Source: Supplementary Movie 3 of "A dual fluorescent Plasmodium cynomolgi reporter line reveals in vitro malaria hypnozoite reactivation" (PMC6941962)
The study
The authors make a transgenic line of the monkey malaria parasite Plasmodium cynomolgi (M strain) carrying two fluorescent reporters, and use it to follow individual liver-stage parasites live in cultured primary rhesus macaque hepatocytes. GFP is driven by the constitutive hsp70 promoter; mCherry is driven by the promoter of lisp2, a marker of developing liver schizonts (the growing, multinucleated forms).

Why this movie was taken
It is part of the basic check that the transgenic line behaves normally through its life cycle. It shows live imaging on a Leica DMI6000B inverted fluorescence microscope at day 10 after sporozoites were added. The large green body is a liver-stage schizont expressing GFP. Green is GFP; mCherry is not shown. There is a single panel: the first frame overlays green on brightfield, whereas the last shows green alone. No drug treatment is mentioned. Scale bar 25 µm. Frame interval and total duration are not stated, and no clock is printed.

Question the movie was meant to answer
What do the GFP-expressing parasite and its surroundings look like at this late stage of liver culture, and what, if anything, changes over time?

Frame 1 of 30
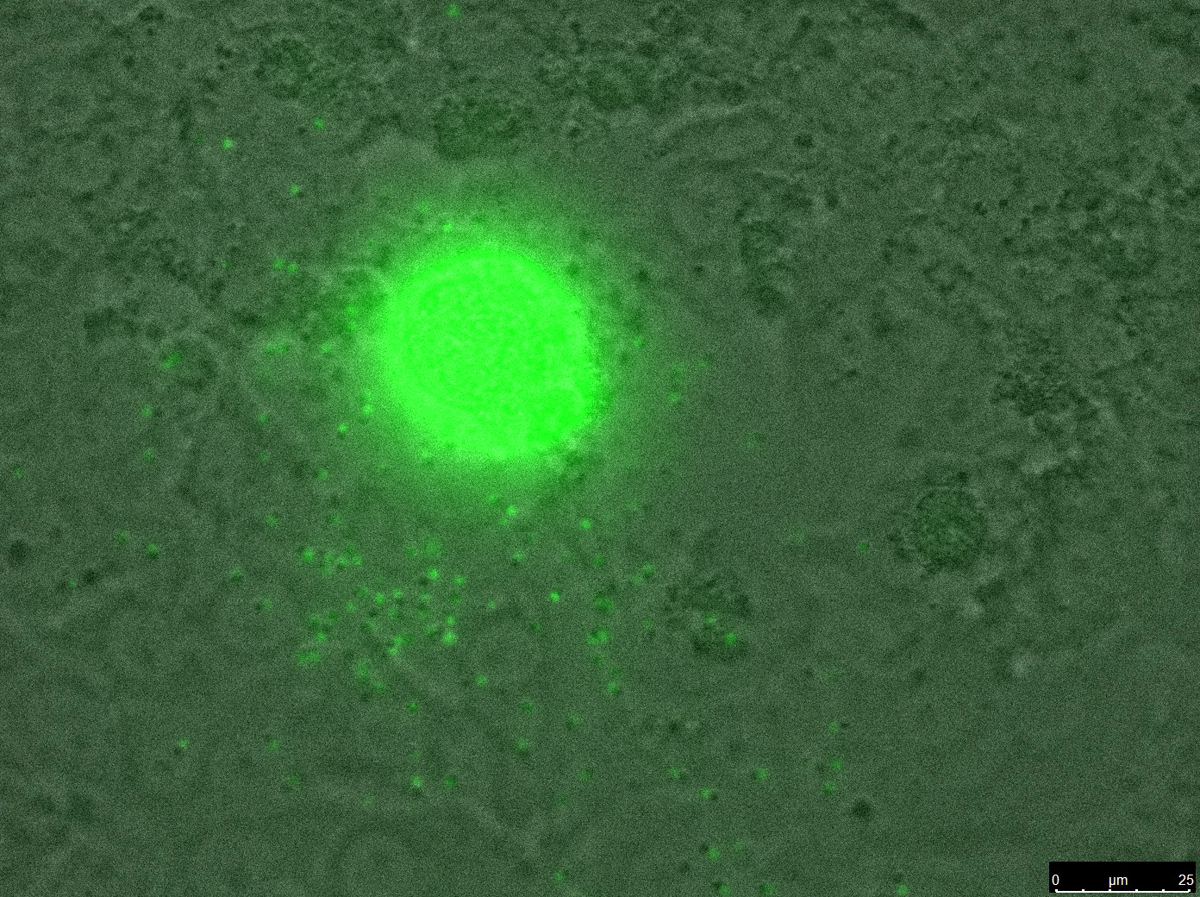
The system is a malaria parasite growing inside a primary macaque hepatocyte. A sporozoite invades and settles in a parasitophorous vacuole. There, if it does not become a dormant hypnozoite, it replicates its genome many times without dividing, forming a multinucleated schizont. Cytokinesis at the end cuts this mass into thousands of merozoites about 1–2 µm across; in *P. berghei* they enter the host cytoplasm when the vacuole membrane breaks down and leave in host-membrane packets called merosomes (PMC3164640). GFP from the constitutive hsp70 promoter reports living, expressing parasite cytoplasm, not stage.

At day 10 this schizont is large, its GFP-filled body roughly 35–40 µm across once glare is allowed for, within the range reported for mature *P. cynomolgi* schizonts (up to about 49 µm, PMC6542585). GFP is near saturation, but brightfield shows a rimmed sac, about 30 µm wide, packed with grains about 1 µm across and tapering at one pole beside a dark granular mass. Packed merozoites would look like this, though grain alone does not prove segmentation. Surrounding hepatocytes lack comparable GFP.

About a hundred GFP-positive bodies, 1–2 µm wide, lie outside, densest to one side. The authors describe the movie as merozoites released from this mature schizont. Their size, GFP and clustering fit that, and the dark hepatocyte granules in the same field carry no such points of signal.

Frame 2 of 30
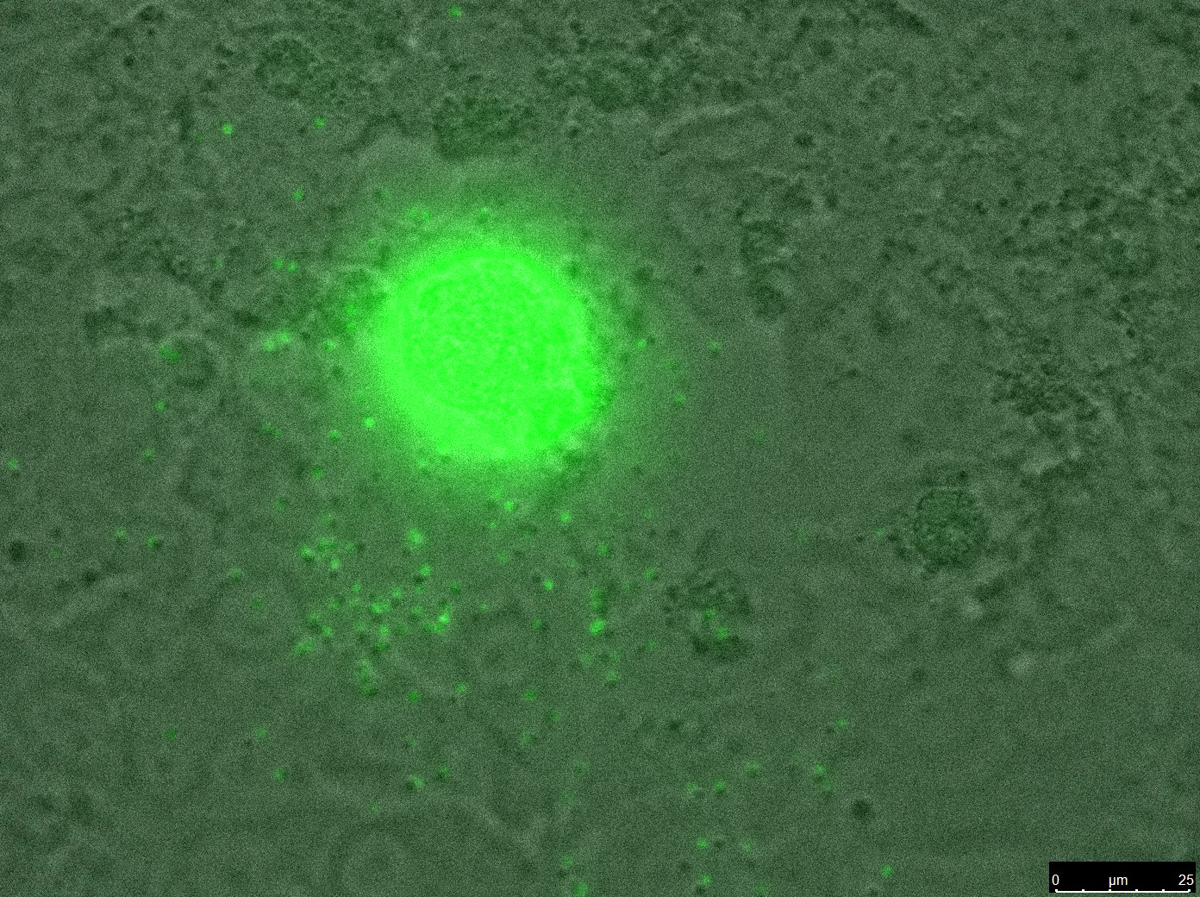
The GFP-positive specks behave as small particles free to move, while the schizont stays intact. Against hepatocyte granules that hold position, many specks shift by roughly 1–3 µm, by different amounts and in different directions, and a few barely move. Stage drift would carry everything together, so this is independent motion. It makes fixed autofluorescent granules a poorer explanation for the mobile specks and strengthens the case for released merozoites, although mobile vesicles or GFP-containing debris remain possible. Brownian jostling of 1–2 µm bodies in the medium could produce these steps, so active motility is not shown.

The schizont keeps its size, rounded outline and strong GFP signal. No speck can be traced leaving it, and the dense group beside it persists without obvious growth. The parasite is therefore not visibly emptying over this interval, and the specks were probably shed earlier, from it or from a neighbour.

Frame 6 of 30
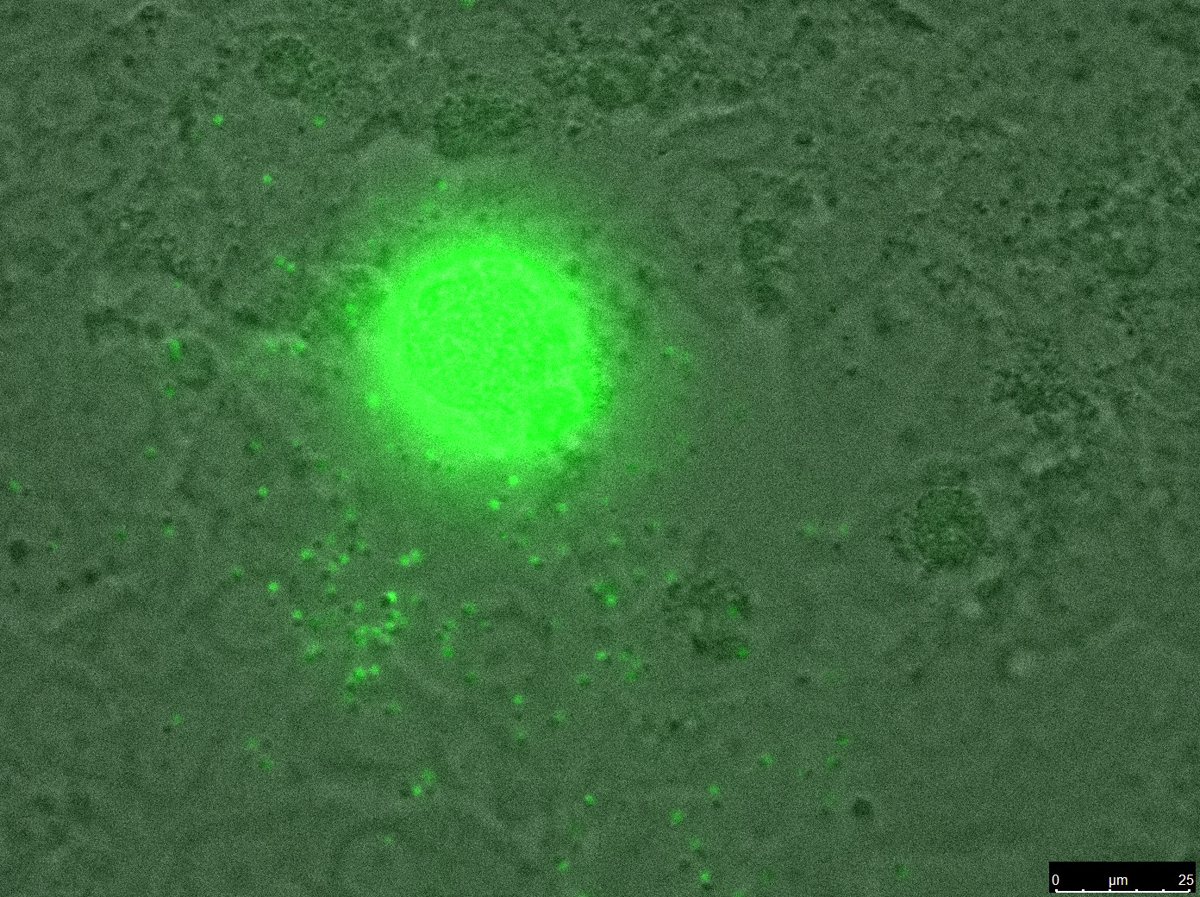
The released bodies diffuse in random steps while the schizont stays intact. Most step about 1–3 µm per frame in unrelated directions, and over four frames their mean squared displacement grows nearly in proportion to the number of frames, as passive Brownian motion predicts. A few hardly move and are probably stuck to cells or substrate. Small groups come together and separate again. The dense patch beside the parasite keeps roughly its place and extent, but that does not require confinement: four random steps of this size spread a body by only about 4 µm, small beside a patch more than 20 µm wide.

Many bodies carry a dark brightfield partner at a similar small offset, so each is probably one dense object seen in two channels. That fits a merozoite, which is both refractile and GFP-filled, and dark granules held in the hepatocytes neither move nor carry such points of GFP. A merozoite is therefore the likelier identity, although GFP alone does not prove it.

The schizont keeps its size, margin and strong GFP. Bodies near its edge change position, and one moves closer to it, but there is no visible outward stream, so the parasite is not detectably rupturing.

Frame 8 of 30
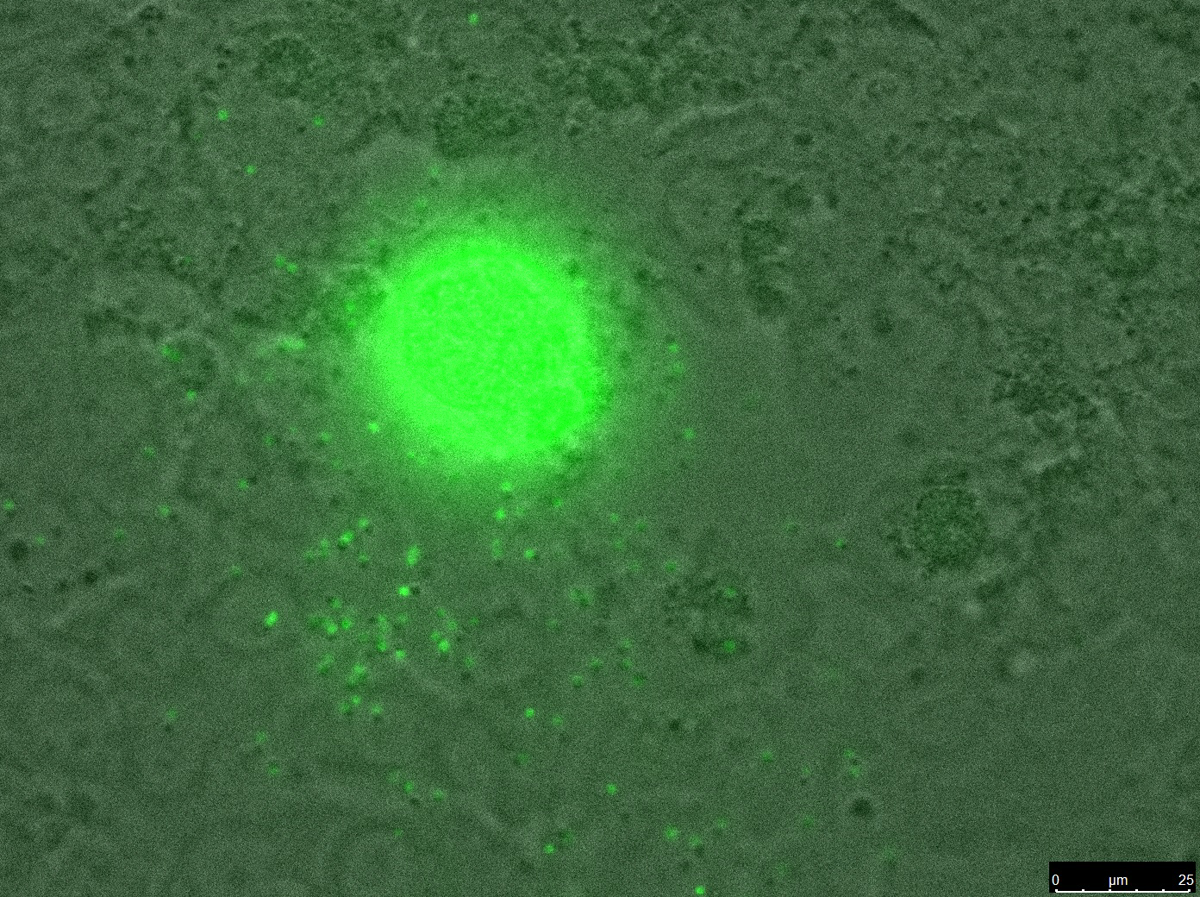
The schizont remains a closed, living compartment, while the small bodies around it keep making short, uncoordinated moves. Most shift by about 1–4 µm in differing directions and about one in ten barely moves. Two just outside the parasite come together and then separate, so that contact was transient rather than fusion. One at the edge of the dense patch moves away in two successive steps, about 6 µm in total, which random steps of this size produce among so many bodies without any motor or flow.

The patch loosens slightly, as expected of particles free to diffuse. The bodies show no common drift and no net movement away from the parasite. Loose merozoites in fluid, over the cells or in the remains of a broken host cell, would behave like this.

A body already visible at the schizont's rim moves about 4 µm, then nearly stalls. The number of bodies near the parasite does not rise, and its margin and GFP signal do not change, so this isolated move is not evidence of new release.

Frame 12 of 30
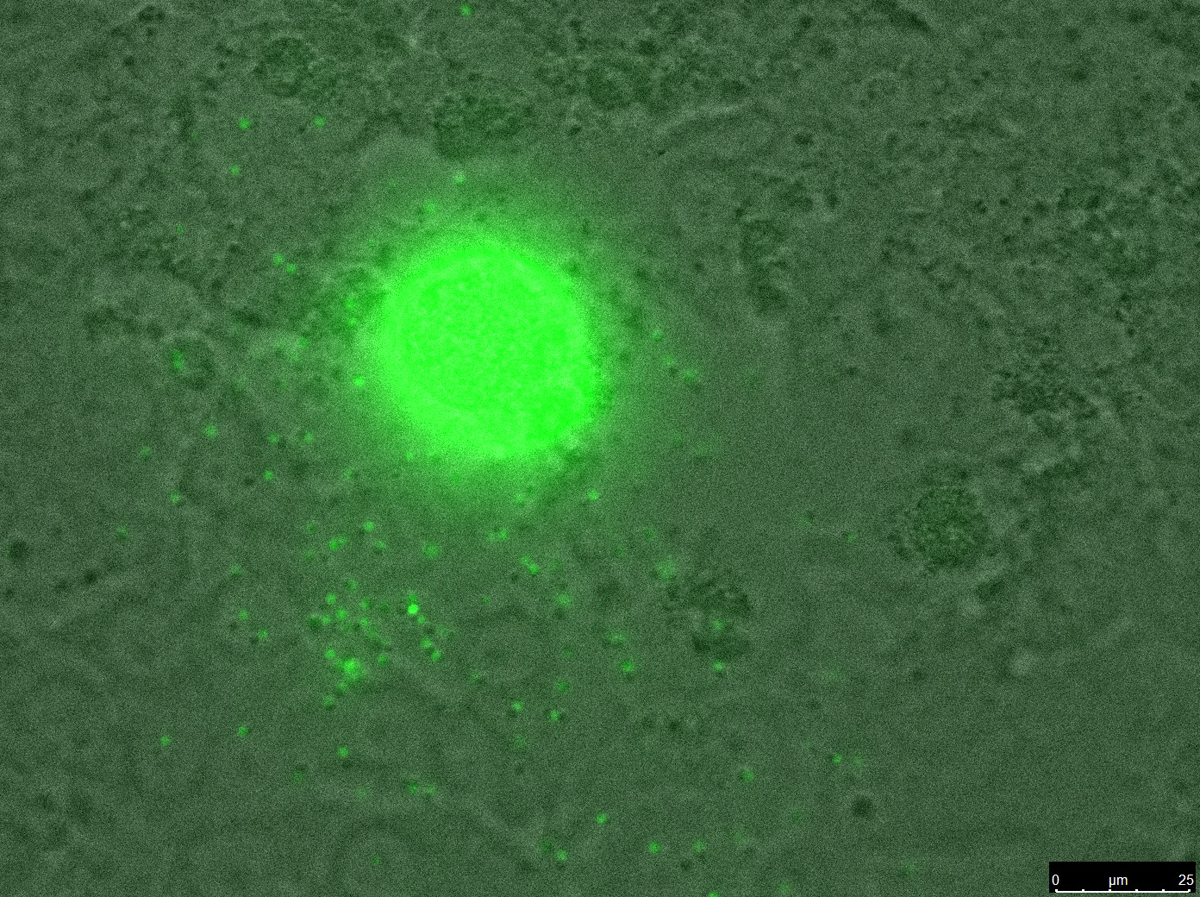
The released bodies keep diffusing and the schizont stays closed. A few cover more ground than the rest: one on the parasite's flank travels about 7 µm over four steps, skirting the margin while two neighbours stay fixed, and one in the patch moves about 10 µm away from the parasite. Such runs look directed, but with random steps of about 2 µm roughly one body in twenty should move 7 µm or more over four frames, so a few among about ninety need no motor or active gliding. Merozoites of other species can glide at about 1 µm/s on suitable surfaces (PMC13212327), but with the frame interval unknown, such bursts cannot be tested here.

Most others wander. The brightest body in the patch steps back and forth by 1–3 µm and ends only about 4 µm from its start. Another bright body at the patch's edge resolves into two that remain neighbours, more likely overlapping particles separating than division.

The schizont keeps its size and strong GFP, with no stream of bodies leaving it. It still holds its contents, and the bodies around it were shed before the movie began.

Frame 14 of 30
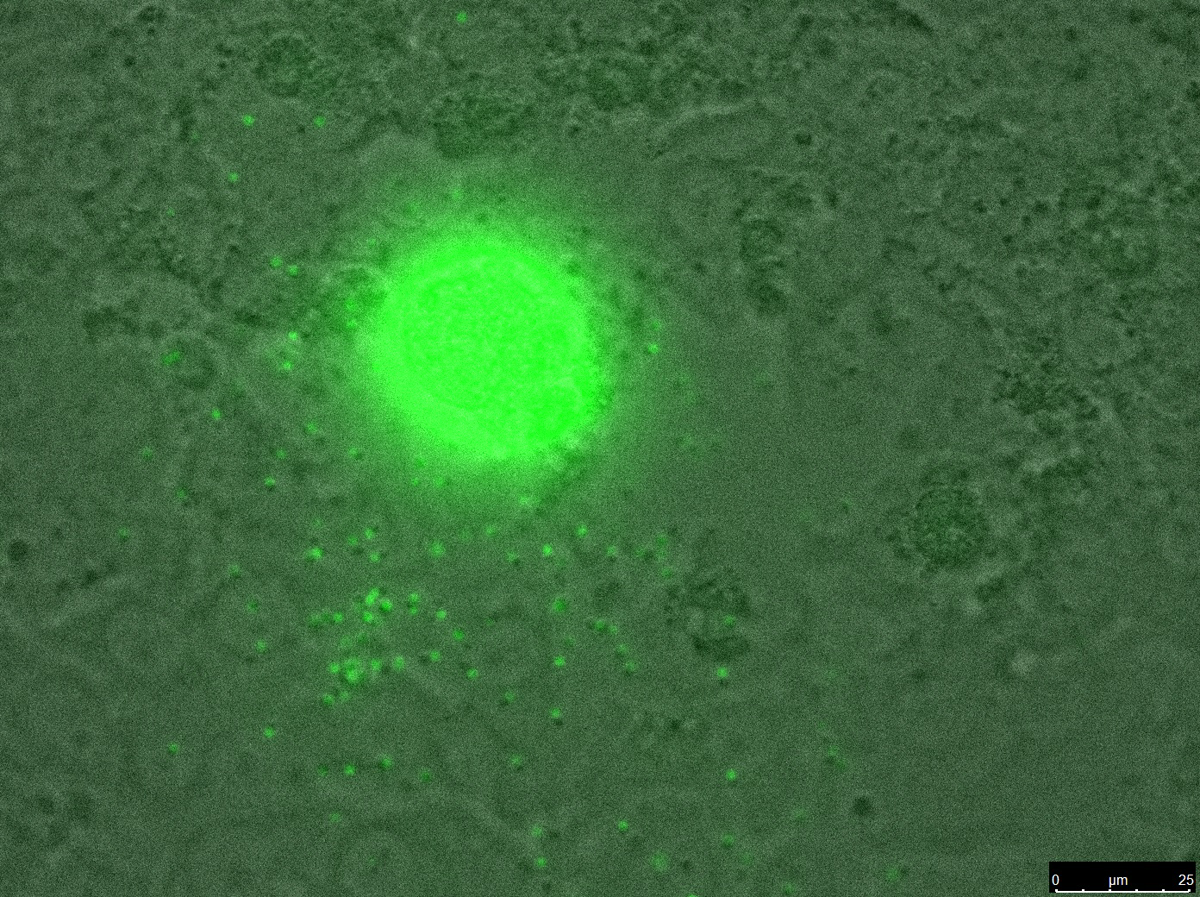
The loose bodies remain mobile, while the schizont shows no step toward rupture. The patch's brightest body shifts about 2–3 µm toward its neighbours. It then no longer stands out, probably because it has moved out of focus, and is best matched to one of a small group that has just gathered there. Such gatherings have come apart before, so this is probably a chance encounter rather than fusion.

Elsewhere the steps are uneven. One body beyond the patch moves about 1–2 µm and then 3–4 µm in roughly the same direction, while others barely shift. Uneven steps are what passive diffusion gives, and the few fixed bodies are probably stuck to cells or substrate. Another body at the parasite's rim is lost against its glare, so its disappearance does not show uptake.

Many bodies keep their dark partner at a similar offset as they move, supporting a single dense object in each case, as expected for a merozoite. The schizont's unchanged outline and strong GFP signal indicate that it still retains its contents.

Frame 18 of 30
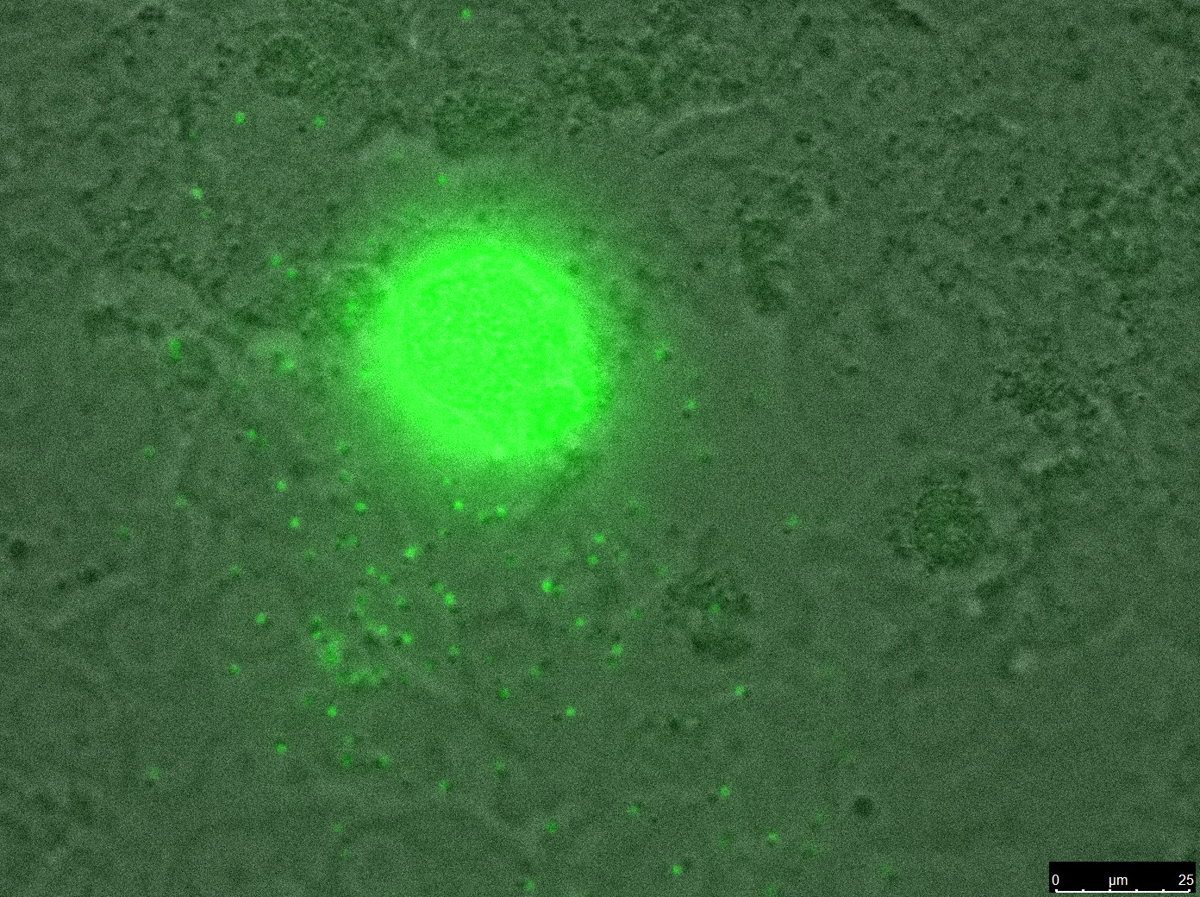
The dense patch reorganises while the schizont remains closed, consistent with small bodies diffusing in three dimensions around the cells. The patch's lower group first draws together into a compact bright spot, then loosens and dims as its centre shifts about 6 µm. Reversible crowding fits this better than fusion, and part of the dimming is probably bodies leaving the focal plane, since blurred discs appear where sharp points had been.

Farther out, one body travels about 10 µm over four steps, the longest move of this interval, while others nearby move less or not at all. That rules out bulk flow, and random stepping among so many bodies accounts for it without motors.

Several bodies now stand out just beyond the schizont's margin, but similar, fainter ones were already there and the number near the parasite has not risen, so they do not establish release. The sac's outline and GFP signal are unchanged, yet in brightfield its grain pattern has slowly altered since the start, while hepatocyte granules keep theirs. The contents are probably rearranging inside a closed compartment, as loosely packed merozoites might, although a slight focus change within this thick body could contribute.

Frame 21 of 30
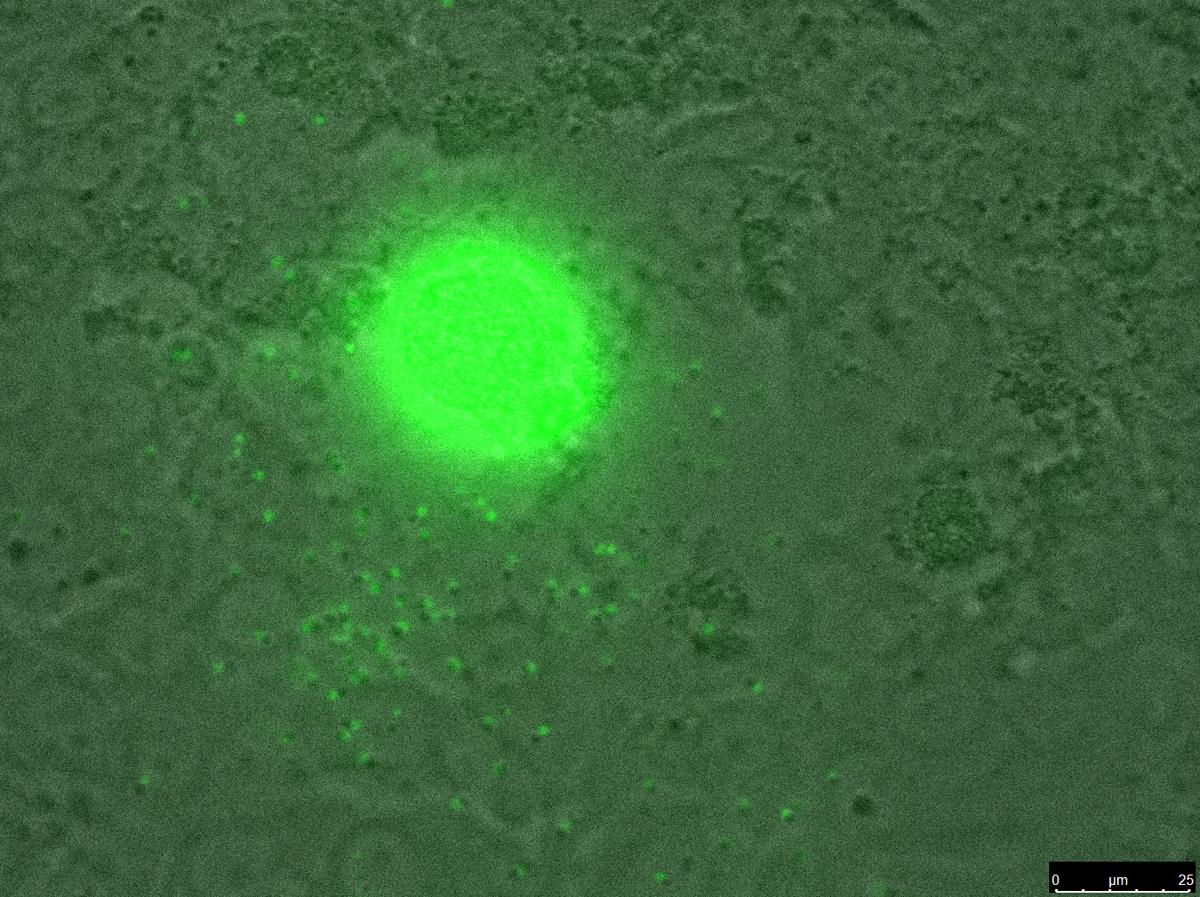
The bodies keep up their random motion, with a few longer moves, while the schizont stays closed. One body just outside the parasite runs alongside its margin for about 7 µm in three lengthening steps, and another in the patch moves about 6 µm in two steps and then stalls. Run-and-stop moves like these are as frequent as random stepping predicts, so they do not call for motor transport or gliding.

Two neighbours on one flank of the schizont move away from it by about 5 µm, and two on the opposite flank do likewise. Averaged over all bodies, however, there is no net movement away from the parasite in this interval, so these pairs are probably coincidence rather than an outflow.

The patch's compact group loosens into separate bodies, supporting reversible crowding rather than fusion, and the faint blur left beside it suggests that some have drifted out of focus. The schizont's size, margin and GFP signal do not change, and the bodies near it do not increase, so the outward moves are not evidence of merozoite release.

